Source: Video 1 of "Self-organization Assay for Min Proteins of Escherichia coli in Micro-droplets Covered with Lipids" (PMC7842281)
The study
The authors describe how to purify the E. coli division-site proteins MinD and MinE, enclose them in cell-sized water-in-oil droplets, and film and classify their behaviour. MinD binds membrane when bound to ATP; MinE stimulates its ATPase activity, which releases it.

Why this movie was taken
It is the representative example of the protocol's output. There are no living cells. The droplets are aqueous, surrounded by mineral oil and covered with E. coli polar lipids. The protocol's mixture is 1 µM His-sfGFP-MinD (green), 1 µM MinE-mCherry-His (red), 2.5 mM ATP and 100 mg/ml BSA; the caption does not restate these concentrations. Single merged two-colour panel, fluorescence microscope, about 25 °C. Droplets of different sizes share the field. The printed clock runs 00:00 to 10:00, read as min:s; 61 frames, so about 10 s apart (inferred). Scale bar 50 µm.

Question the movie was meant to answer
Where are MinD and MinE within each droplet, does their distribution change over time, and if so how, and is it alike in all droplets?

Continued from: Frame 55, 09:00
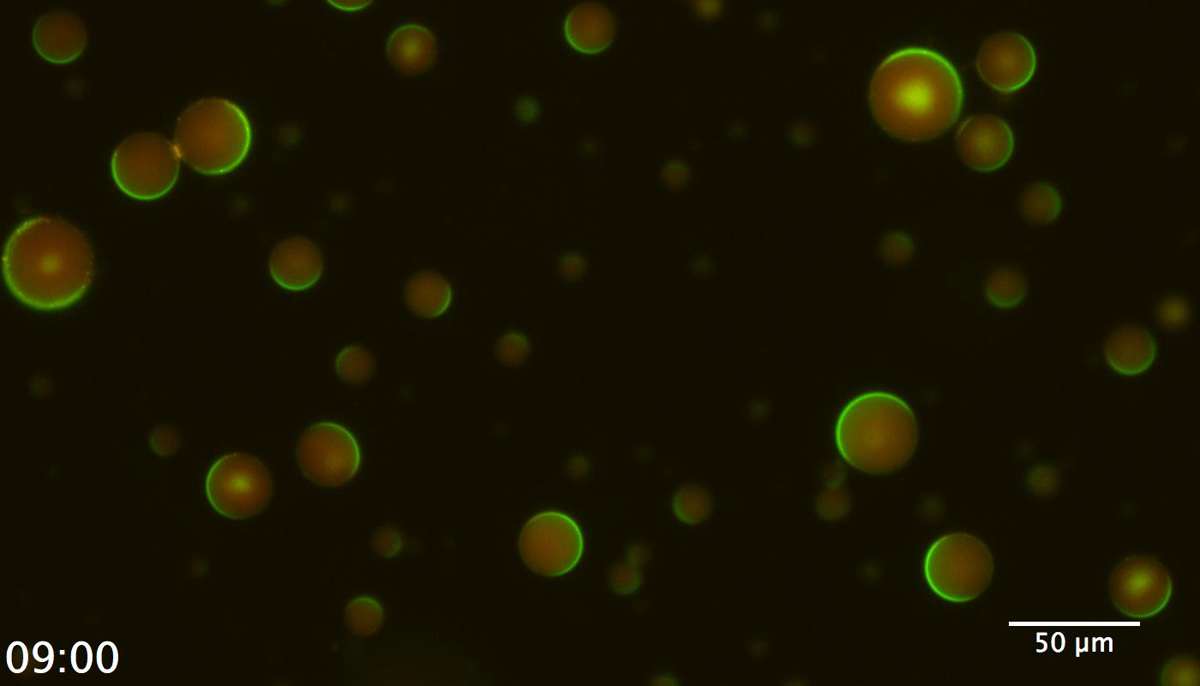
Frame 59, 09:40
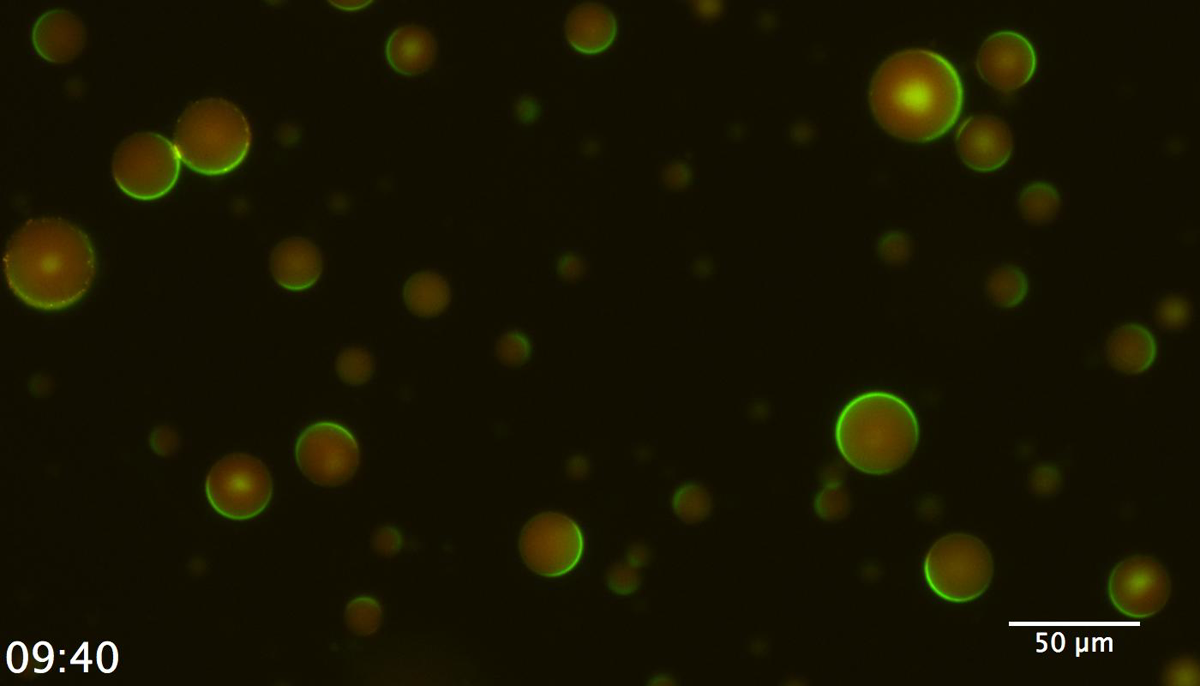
MinD is being caught between sites. In the droplet right of midfield's large left neighbours, the sfGFP-MinD arc on the right flank fades within 20 s, and the smaller droplet below it loses its upper-left arc too. Both then stay nearly even and dim for about 20 s. The released MinD is probably in the lumen regaining ATP, but their interiors do not visibly brighten, and in droplets this small blurred membrane light would mask it. Neither has yet chosen a new side.

The large left droplet's crescent breaks into mixed-signal specks from the granular upper left downward, while faint MinD returns on the right. This supports clustering on the older MinD and repeats 06:00–06:30 after about three and a half minutes. The contact brightens partly because the smaller touching droplet's own arc slides along its bottom into it.

The lower large right-hand arc spreads from the left and top around the bottom, still leaving a gap at the lower right, as at 05:10–05:20, fitting its cycle of just over four minutes. The lower-left pair's right member reaches the upper left, nearly completing a circuit since 07:00, and the upper large droplet's arc starts its next lap, sliding from the top down the right side.

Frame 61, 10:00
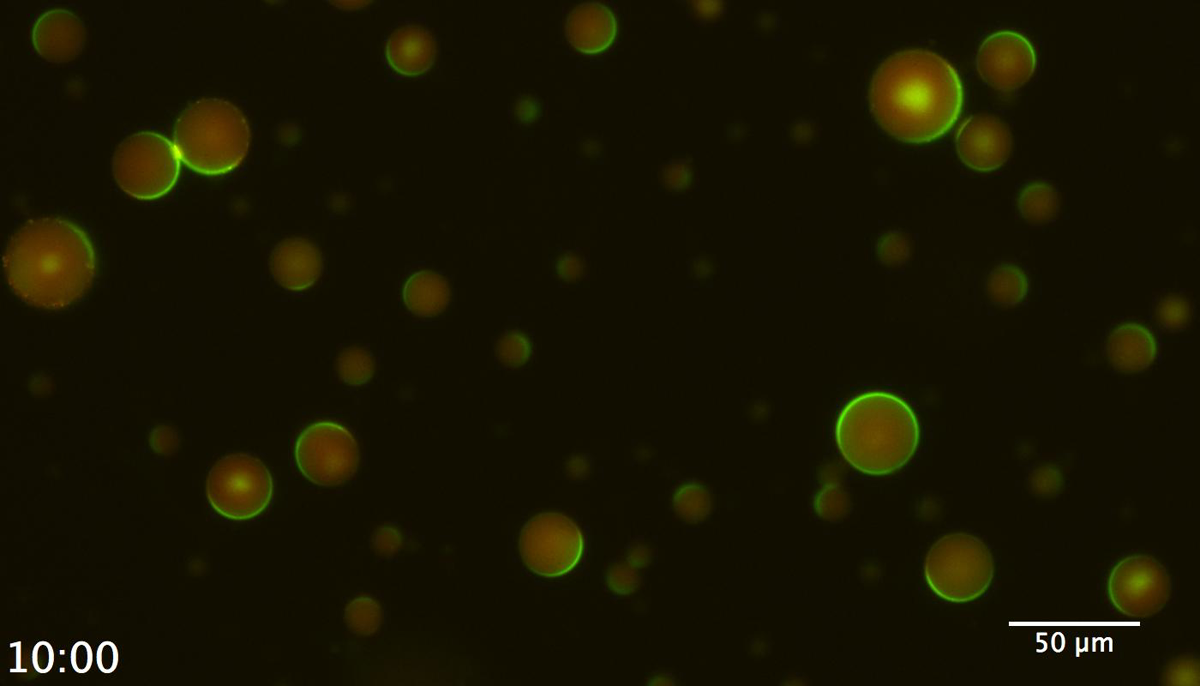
The two droplets caught between sites are choosing new sides, completing their switches. Near midfield, an even rim becomes a weak left sfGFP-MinD arc, opposite the old right one; the smaller droplet below gathers weak MinD at its bottom after losing its upper-left arc. MinD probably recharged with ATP in the lumen, then rebound cooperatively where MinE was sparse.

The large left droplet's crescent collapses into specks that lose sfGFP but keep mCherry, while its right arc strengthens. After 03:00 and 06:30, this third exchange confirms a period near three and a half minutes. Right of it, the bottom arc fades as the interior gains a little sfGFP, so release currently outpaces rebinding. The lower large right-hand ring nearly closes, its lower right filling last.

The lower-left pair's right member brings its arc onto the left flank, essentially closing its circuit. The bottom-right droplet's arc is again on the left flank, as at 07:00, and the upper large droplet's is on the right, still circling. MinD, MinE and ATP in a crowded, lipid-bounded droplet thus sustain both circling and switching throughout, without clear synchrony between droplets; several switching droplets have turned to circling, and none has visibly gone the other way.

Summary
MinD–ATP binds the droplet membrane cooperatively and recruits MinE. MinE triggers hydrolysis, and released MinD must regain ATP before rebinding. With these proteins, ATP, lipid and a protein crowder, most in-focus droplets are already polarized at 00:00, and their MinD patches keep relocating until 10:00, with periods of about 2.8 to 4.3 minutes. In some droplets MinD circles the rim throughout, in either sense (the bottom-right droplet, about three minutes). In others it fades on one side and reappears on the other with no wave along the rim, probably crossing the lumen. The main trend is from switching to circling. The lower-left pair's left member switches once, around 00:45, then circles. The upper large right-hand droplet exchanges patches until about 04:30 and circles from 05:00, and the pair's right member from about 06:30. The lower large right-hand droplet keeps switching between a near-complete ring, a lower-right crescent and an upper-left arc in just over four minutes. The large left droplet exchanges sides at 03:00, 06:30 and 10:00, leaving MinE-rich specks. Neighbours keep no common phase, so each droplet acts as its own oscillator.

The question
The movie answers this clearly for MinD and partly for MinE. MinD forms membrane arcs, crescents or near-rings, with some in the lumen; in the lower large right-hand droplet the luminal signal falls as rim signal rises and the reverse. MinE signal is mostly luminal, but a faint MinE crescent also accompanies the MinD arc and rises roughly 10–30 s after it at each point of membrane, so it sits toward the rear of travelling arcs. MinE also joins MinD in specks and lingers at a droplet contact. The merged, widefield image limits how much MinE can be assigned to the membrane. The pattern changes continually and repeats. Droplets are not alike in direction, phase, dwell or mode. Of 23 followed around the rim, seven circle throughout, about five turn from switching or mixed motion to circling, and the rest switch or stay mixed; none goes from circling to switching. Small or blurred droplets are classified less surely, and a switch could be a wave passing out of focus.

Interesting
1. Switching gives way to circling, never the reverse here. The same order was reported in earlier droplets, where most standing waves at 1 µM MinE became travelling waves after about four oscillations, and the balance of MinD binding and release set the mode (PMC6667215, PMC9177070). Switching may therefore be an early, slowly relaxing state. The trend is fairly sure; why some droplets had not changed is not. Test: longer three-dimensional imaging from the moment of encapsulation, with MinE varied.

2. MinE follows MinD on the membrane, and specks in the large left and larger touching droplets lose sfGFP before mCherry (05:30, 08:30, 10:00). MinE may outlast MinD by rebinding to remaining MinD; lingering by its own lipid affinity is possible, although BSA suppresses MinE's binding to membrane without MinD (PMC6667215). The order is sure, the cause is not. Test: separate channels, single-molecule dwell times and a membrane-binding-deficient MinE.

3. The lower large right-hand droplet holds its patch for long, then transfers it within tens of seconds. At its upper left, MinE keeps rising for about 20 s after MinD peaks, just before the break (05:30–06:10). This suggests threshold-like release once MinE builds up. I am moderately sure of the timing, from two cycles. Test: vary the MinE:MinD ratio and measure dwell and transfer separately.

4. sfGFP at the centre of a few droplets (upper large, large left, bottom-right, lower-left pair's left member) rises steadily, independent of the rim cycle. It may be out-of-focus membrane MinD or aggregation; the movie cannot tell. Test: optical sections.

